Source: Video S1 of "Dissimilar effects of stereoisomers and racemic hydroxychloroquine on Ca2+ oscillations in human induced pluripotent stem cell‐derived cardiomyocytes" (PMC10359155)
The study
The authors separate hydroxychloroquine (HCQ) into its two mirror-image forms, R(−) and S(+), and compare these with the racemic mixture in cultured human cardiomyocytes derived from induced pluripotent stem cells (iCell, from a donor with no known disease). The main assay is a calcium-dye plate reader, not this movie.

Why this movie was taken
It is the control, showing cardiomyocytes without drug, apparently about 10 days after plating on gelatin-coated 96-well plates. A single greyscale view with no labels; it looks like transmitted light, with no fluorescent marker, though the paper does not state the imaging method. The video's title says playback is 4x speed. Frame interval and scale are not given. The noisy strip at the top of the first frame is probably a recording artefact. The XML pairs this file with Video S1, but the file is numbered s002 and nothing in the frames confirms it; the companion movie shows cells 5 min after 400 µM racemic HCQ.

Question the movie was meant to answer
Do the cells in the culture move, and if so, where, how often and with what pattern across the field?

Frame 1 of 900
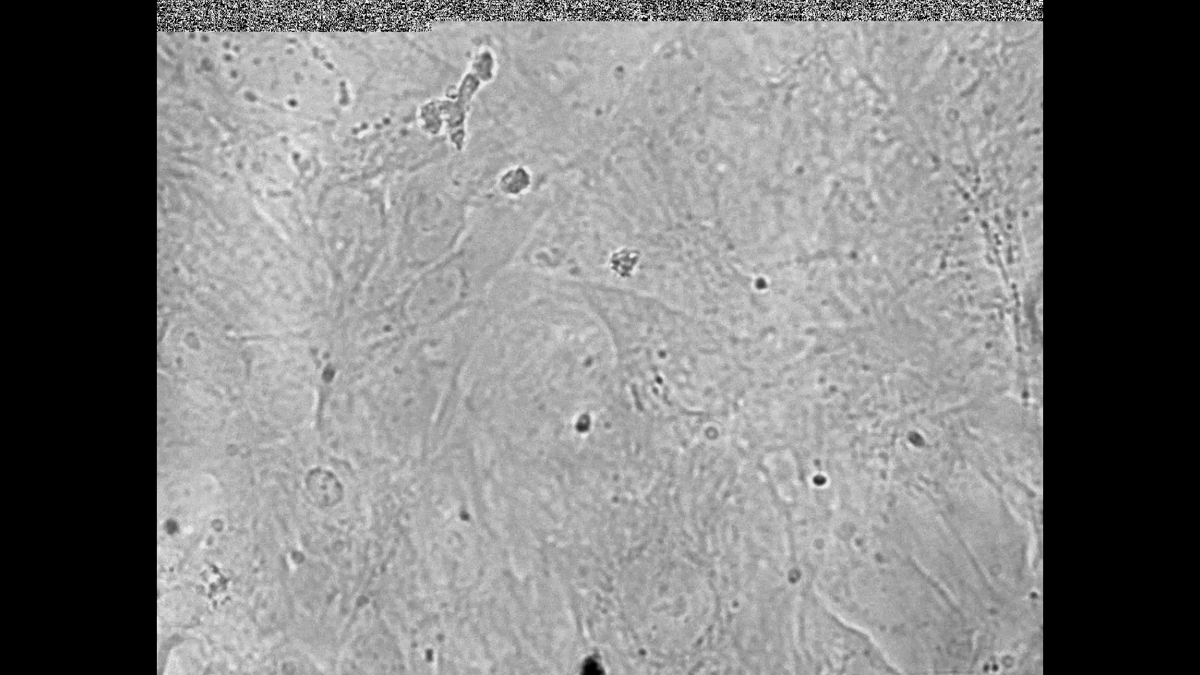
These human iPSC-derived cardiomyocytes form a thin, spread sheet in which, in cultures of this kind, cells are coupled electrically through gap junctions and mechanically through adherens junctions and desmosomes. Such cells usually beat unprompted: membrane and calcium clocks depolarise them, L-type channels admit calcium, ryanodine receptors release more from the sarcoplasmic reticulum, and myosin shortens the sarcomeres until SERCA and the sodium-calcium exchanger clear the calcium. Because current passes between neighbours, a coupled sheet should contract as one, whereas poorly coupled patches would twitch at their own times. This untreated control asks which pattern holds, giving the baseline for judging hydroxychloroquine, a drug known to block several cardiac ion channels.

At the start the layer looks nearly confluent and well attached: the cells are flat, with indistinct borders, faint oval outlines that are probably nuclei, and long ridges that may be cell edges or bundles of contractile fibres. Rows of granules lie along some cells, perhaps lipid droplets or other vesicles, and will serve as natural markers of movement. The few rounded, rough bodies and the branched clump are probably dead or loosely attached cells on top. One still frame cannot show whether the sheet is beating, or its phase.

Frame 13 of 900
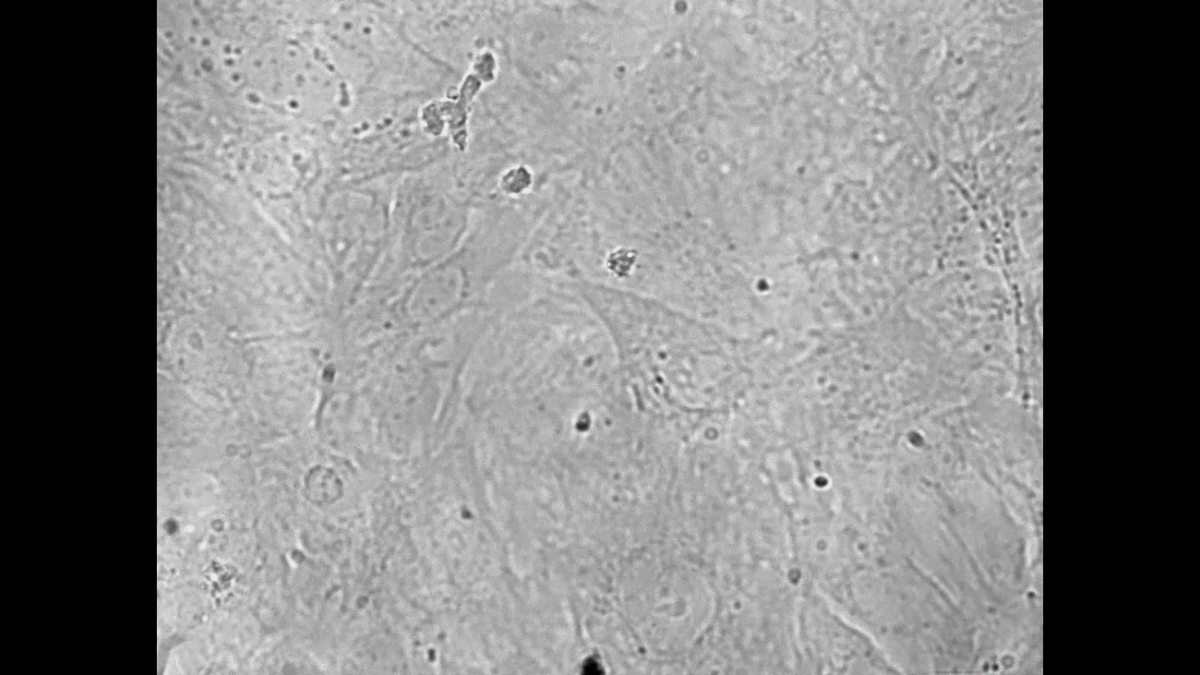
The sheet relaxes. The recording opened with the cells already contracted, and by about frame 7 they have let go; everything then lies still through frame 13. In this one quick step the granular cluster slides back toward the rounded body by about a tenth of its own width, the round nuclear outline on the far side of the arched cell edge moves as well, and the rounded body, the clump and the dark granule farther over and below shift in other directions by smaller amounts. Stage drift would carry all of them one way. Markers moving different ways at the same moment are what release of a tethered sheet should look like: shortened patches lengthen, and the neighbours they had stretched recoil.

The likely cause is calcium removal. SERCA and the sodium-calcium exchanger lower cytosolic calcium, cross-bridges detach, and titin and the attached neighbours return the sarcomeres to rest length. Only the mechanical result is visible here.

The step reaches markers on both sides of the field, so a broad part of the sheet relaxes together. One relaxation gives no rate yet.

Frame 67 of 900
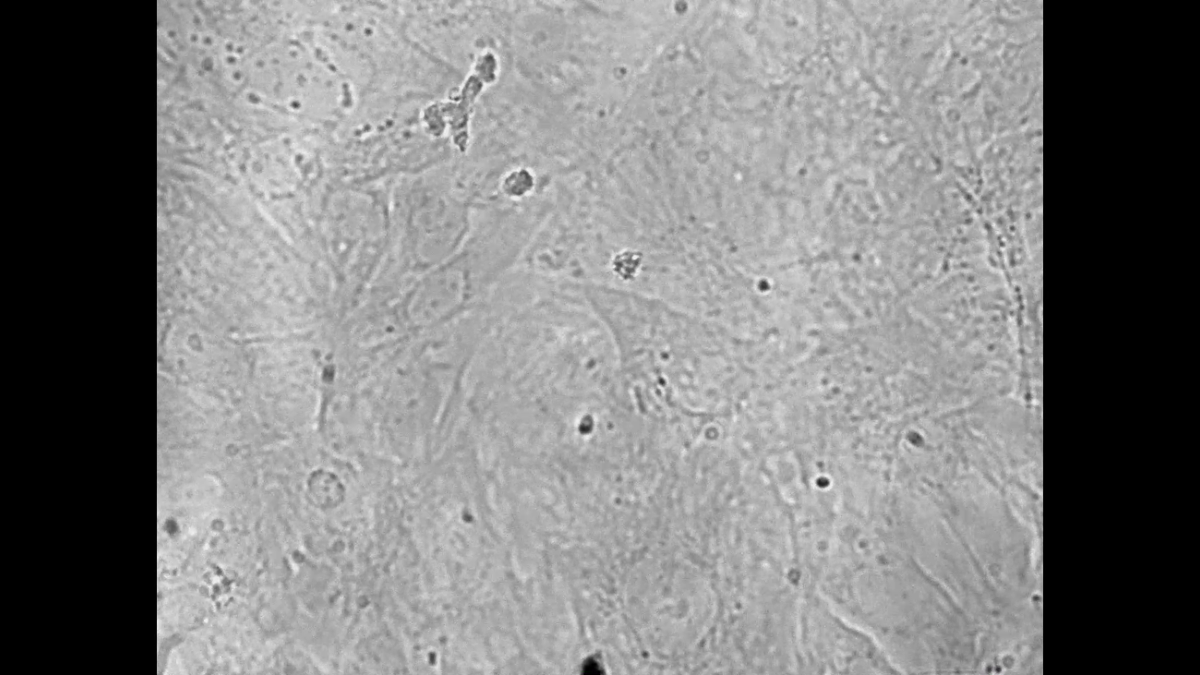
The cardiomyocytes beat three times: the sheet contracts from about frame 22 to 30, again from 44 to 52, and a third contraction is just under way at 67. With each one the granular cluster is pulled away from the rounded body and then returns. The tissue between the cluster and the compact dark granule shortens most strongly, while the tissue back toward the rounded body stretches. Shortening probably follows calcium binding to troponin, which lets myosin pull on actin, and the recoil follows calcium removal.

The beat is not confined to the cluster. The round nuclear outline, the granule-laden cell near the edge of the field and the dark granule farther over and below all move within about two frames of the cluster, each in its own direction, and the rounded body gives a smaller tug. Distant patches pulling different ways at the same time cannot all be dragged passively from one spot, so the cells are probably coupled electrically.

Beats start about 22 frames apart, and the contraction takes up only about a third of each cycle.

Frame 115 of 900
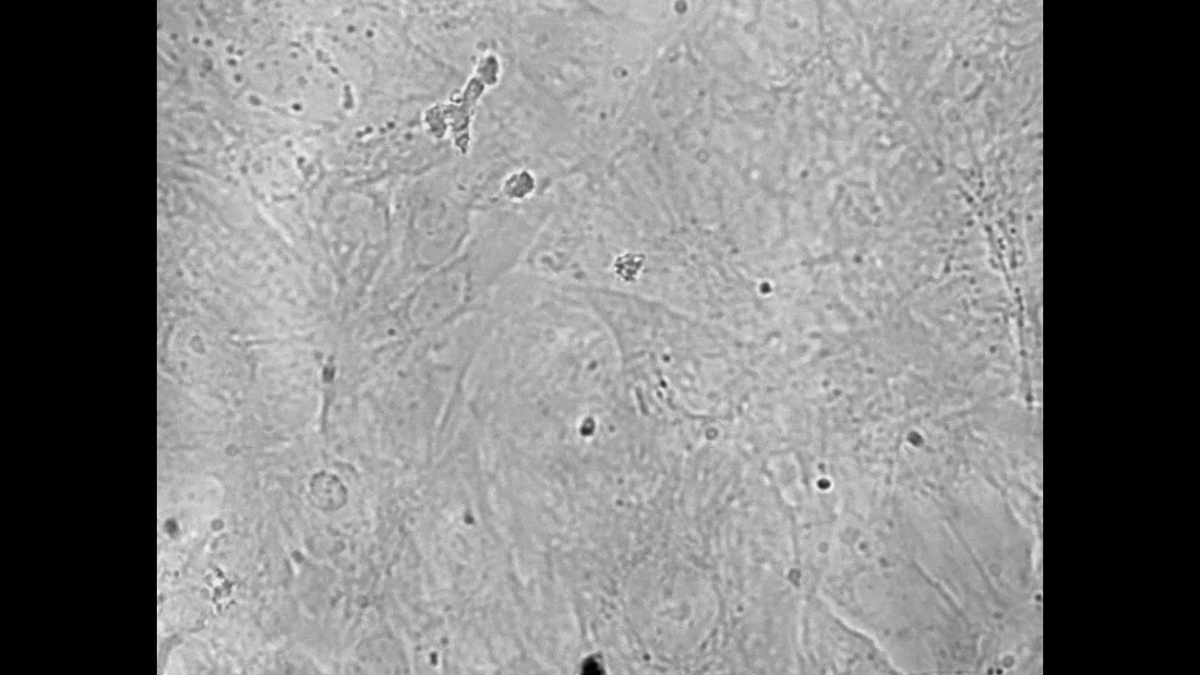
The sheet keeps one rhythm. It finishes the contraction under way at 67 by about frame 72, contracts again from 89 to 96, and is caught in a further contraction at 115. Onsets are 22 to 23 frames apart, each contraction lasts about 7 frames and the rest is still diastole. No second, smaller beat appears midway, so this is the true rate. Regular repeats of constant size point to rhythmic depolarisation with calcium stores that refill fully between beats.

The field contracts as a mosaic. The granular cluster is pulled toward the compact dark granule, the round nuclear outline and the tissue near it are pulled away from the sheet's middle, and the dark granule farther over moves toward the cluster, all together. Even the rounded body moves, by about a third as much as the cluster. In other hiPSC-cardiomyocyte sheets, one spreading excitation likewise evokes a synchronous movement that starts mechanically at several sites (PMC7511828).

Beneath the beats all cell markers creep slowly in one direction while dust-like marks stay put: stage drift, not migration.

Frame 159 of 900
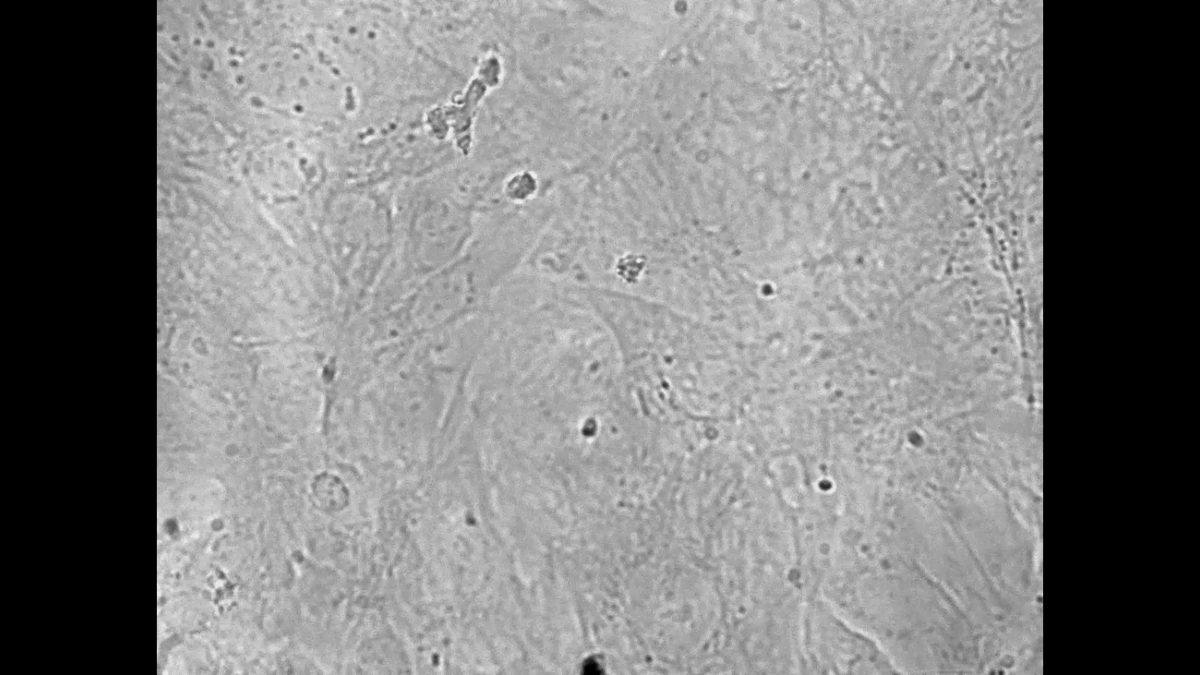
The cardiomyocytes contract again with the same force and pattern. The contraction under way at 115 ends by about frame 118, another runs from 134 to about 141, and a third starts near 154 and still holds at 159. The intervals are about 23 and then 20 frames, a slight quickening. Distant patches show the same quickening: the round nuclear outline and the dark granule farther over follow the cluster beat for beat, so one pacemaking source probably drives the whole visible sheet and its variations reach every patch.

Contraction still fills only about a third of the cycle, leaving time to clear calcium and for channels to recover from inactivation. The cluster's pull is the same size after the shorter interval, so that recovery seems complete at this rate.

The compact dark granule adds a second phase. It shifts one way as the contraction begins and swings back past its rest position as the cluster lets go, probably because the patches around it release in a different order. The slow creep shared by all cell markers is stage drift.

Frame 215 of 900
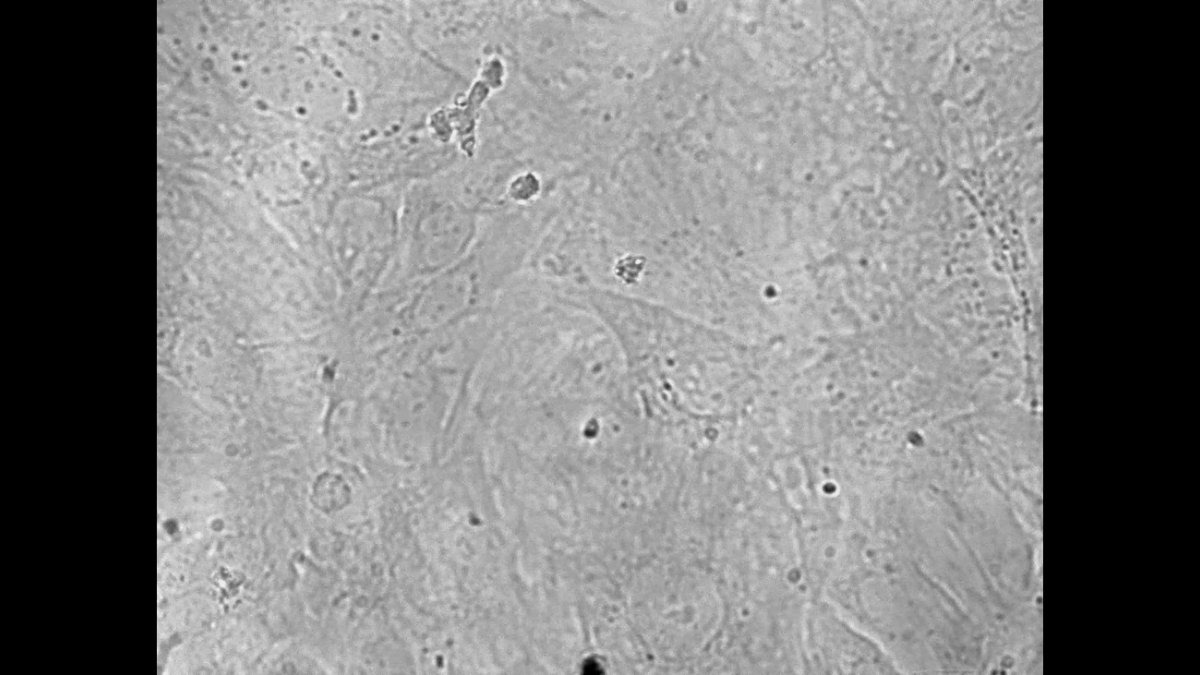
The cardiomyocytes relax from the contraction at 159 by about frame 162, beat twice more, from 174 to 180 and 196 to 204, and end at rest. The intervals are about 20 and 22 frames, so the pacemaker's cycle length wanders by a couple of frames from beat to beat. Modest variation of this kind is normal in spontaneously firing cells, where small differences in diastolic depolarisation or in spontaneous calcium release set the moment of the next action potential.

Each pull of the granular cluster has the same size, and the round nuclear outline and the tissue below it move just as far in every beat, so calcium release and force recover fully at these intervals.

The compact dark granule swings twice per beat, one way at onset and the other way as the cluster relaxes, and its return swing is strong near frame 181 and weaker near 205. The granule-laden cell likewise keeps moving while the cluster is already letting go. The sheet therefore starts nearly together but releases patch by patch. Shared slow drift again indicates stage movement, not migration.

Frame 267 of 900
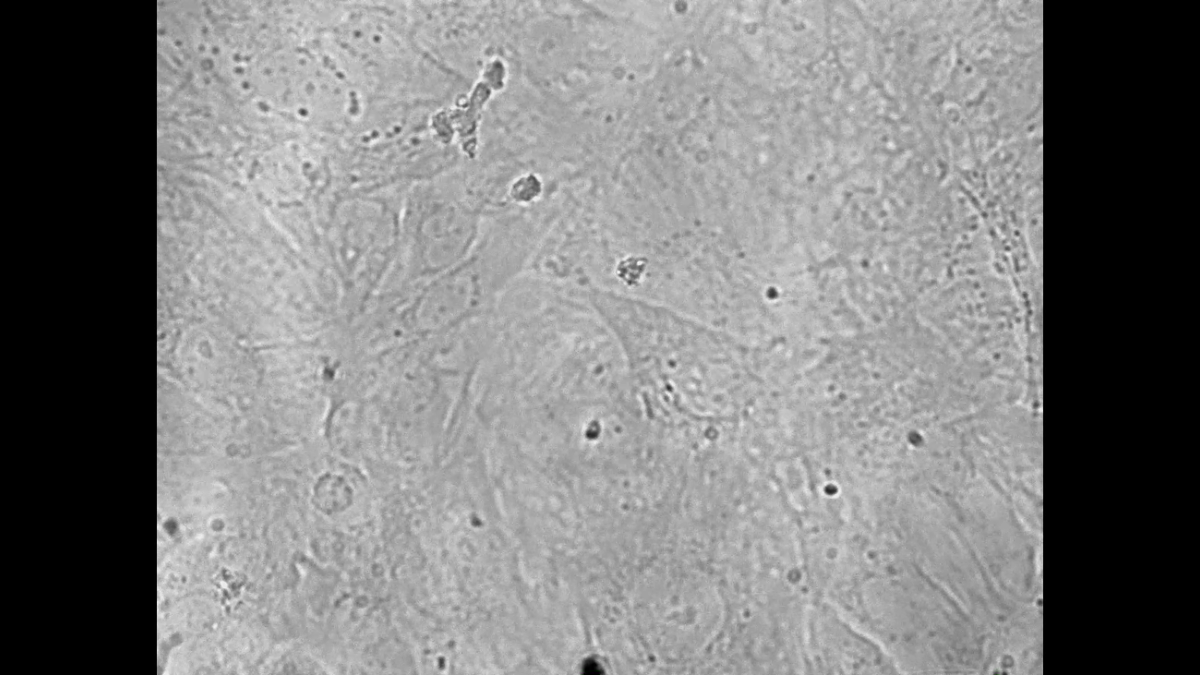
The sheet beats twice and then stops for a while. Contractions run from about frame 220 to 228 and 240 to 247, the second about as strong as the first; after that nothing moves except slow drift, and at 267 the cells have been quiet for 27 frames since the last onset, longer than any earlier interval. Every region falls silent together: the granular cluster, the round nuclear outline, the dark granule farther over and the granule-laden cell all stay at rest. No contraction has been overlooked, since each lasts about 8 frames.

A simultaneous pause across the field suggests that the pacemaker itself failed to fire on time, because a local conduction block would have silenced only some patches. Slower diastolic depolarisation or a missed trigger from the calcium clock could do this; the images cannot say which.

In the two beats the dark granule farther over and below again moves toward the cluster while the cluster moves away from the rounded body. This confirms that shortening occurs on both sides rather than in one pulling patch.

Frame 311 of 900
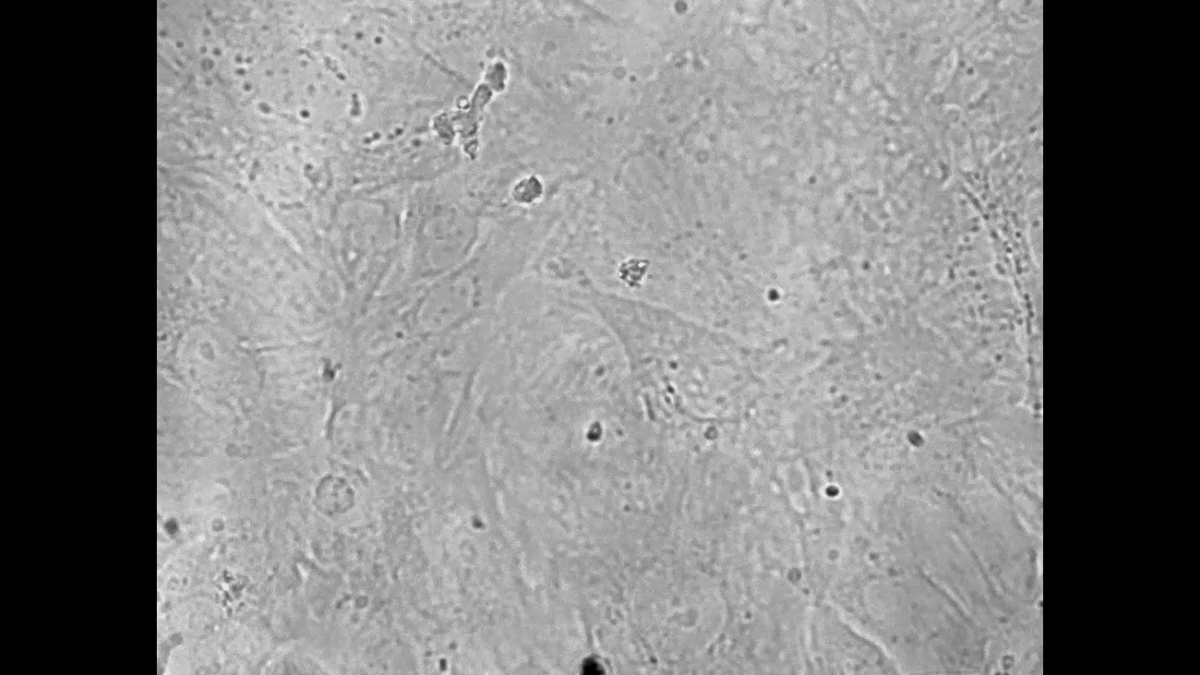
The pause ends and the rhythm resumes. The whole sheet contracts at about frame 272, some 32 frames after the previous onset, then again at 295, 23 frames later, and is at rest at 311. The long interval was about one and a half normal cycles, not two, so it looks less like a beat blocked on its way out of a regular pacemaker than like a pacemaker that fired late and restarted its cycle from there.

Both contractions are full-sized. The granular cluster, the round nuclear outline and the dark granule farther over move no farther after the long rest than in ordinary beats, so extra filling time did not visibly add calcium release or force. The first does last a little longer than average, about 9 frames.

The compact dark granule shifts one way as each contraction begins and swings crosswise the other way as the cluster relaxes. Cells around it may hold tension slightly longer, or they may be rebounding; the lag does not separate these. All patches restart together after the pause, which strengthens the case for one shared drive.

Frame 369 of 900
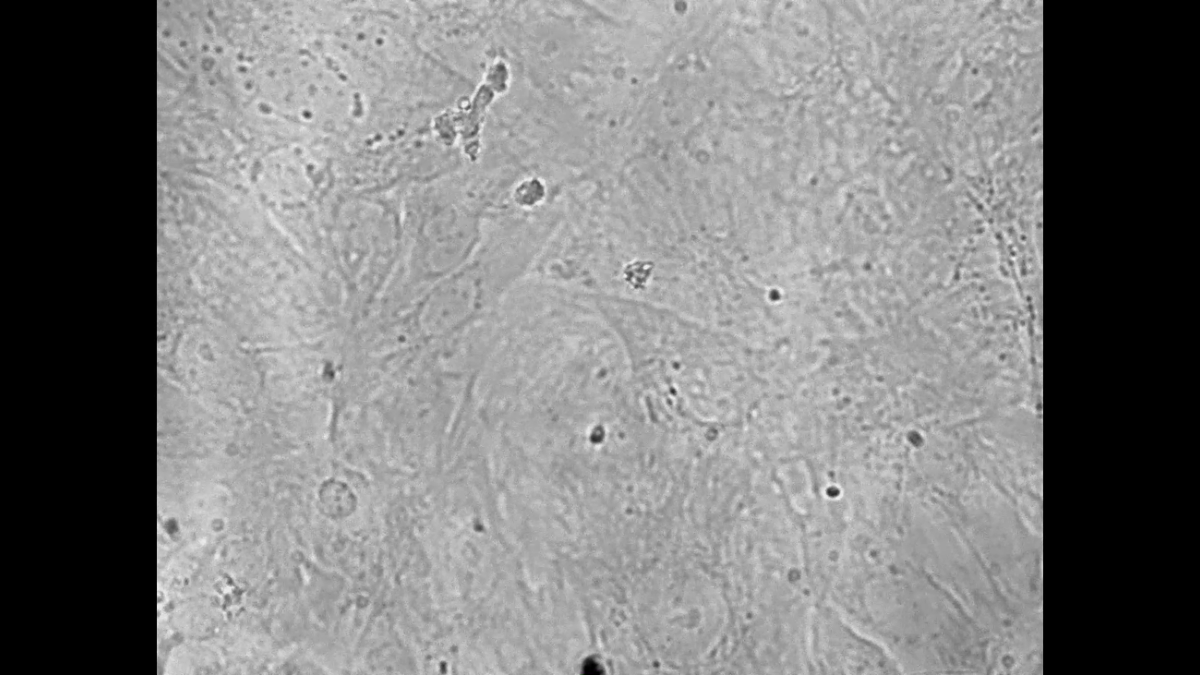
The cardiomyocytes beat three times, with onsets near frames 320, 344 and 366, the last still under way at 369. Intervals of 25, 23 and 23 frames are close to the earlier rhythm, slightly slow at first, so the pause left no lasting change in the pacemaker. Pull size is unchanged, and the round nuclear outline, the granule-laden cell and the dark granule farther over keep time with the granular cluster.

During each contraction, fine streaks between the cluster and the compact dark granule stand out more clearly and then fade at rest. They appear in the patch that shortens most, so they are probably contractile fibres under tension or a cell surface that wrinkles as sarcomeres shorten. A plain patch beside the arched cell edge does not gain contrast at the same moments, so a general change of focus is unlikely; a local change in cell height could still contribute.

The compact dark granule again shifts one way at onset and swings the other way near the end of both completed beats, so this two-phase movement is a regular part of the cycle.

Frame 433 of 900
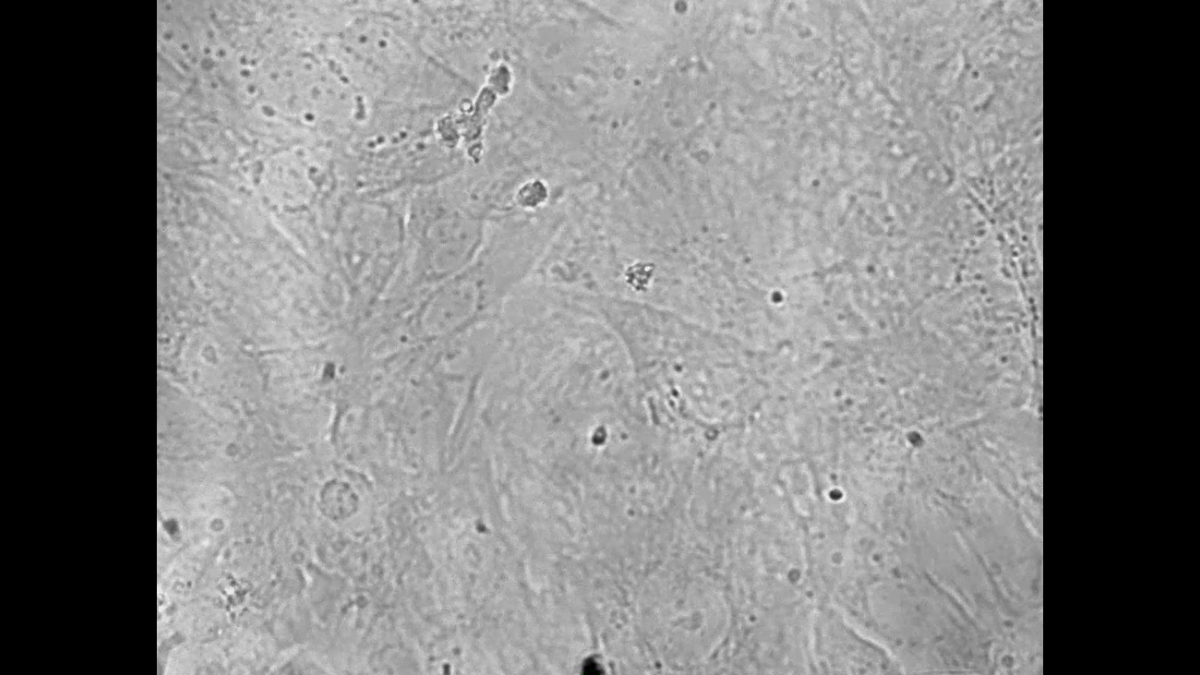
The sheet relaxes by about frame 374, contracts from 390 to 396 and 412 to 420, and is just starting another contraction at 433. The intervals, about 23, 22 and 21 frames, are regular with a slight quickening. The displaced granular cluster at the end is therefore the rising phase of a new beat and not slow relaxation: calcium is probably entering through L-type channels and triggering sarcoplasmic release at this moment.

The contraction near 390 is a full one, equal in size to its neighbours and short, about 6 frames. The round nuclear outline, the tissue below it and the dark granule farther over take part in both beats, each along its own fixed axis. Such fixed local directions suggest that the sarcomeres of each patch have their own alignment, as expected in a flat culture where nothing orients the cells; some regions shorten and others are stretched in every beat.

Between beats every marker returns to its place once shared drift is removed, so neither lasting tension nor migration builds up.

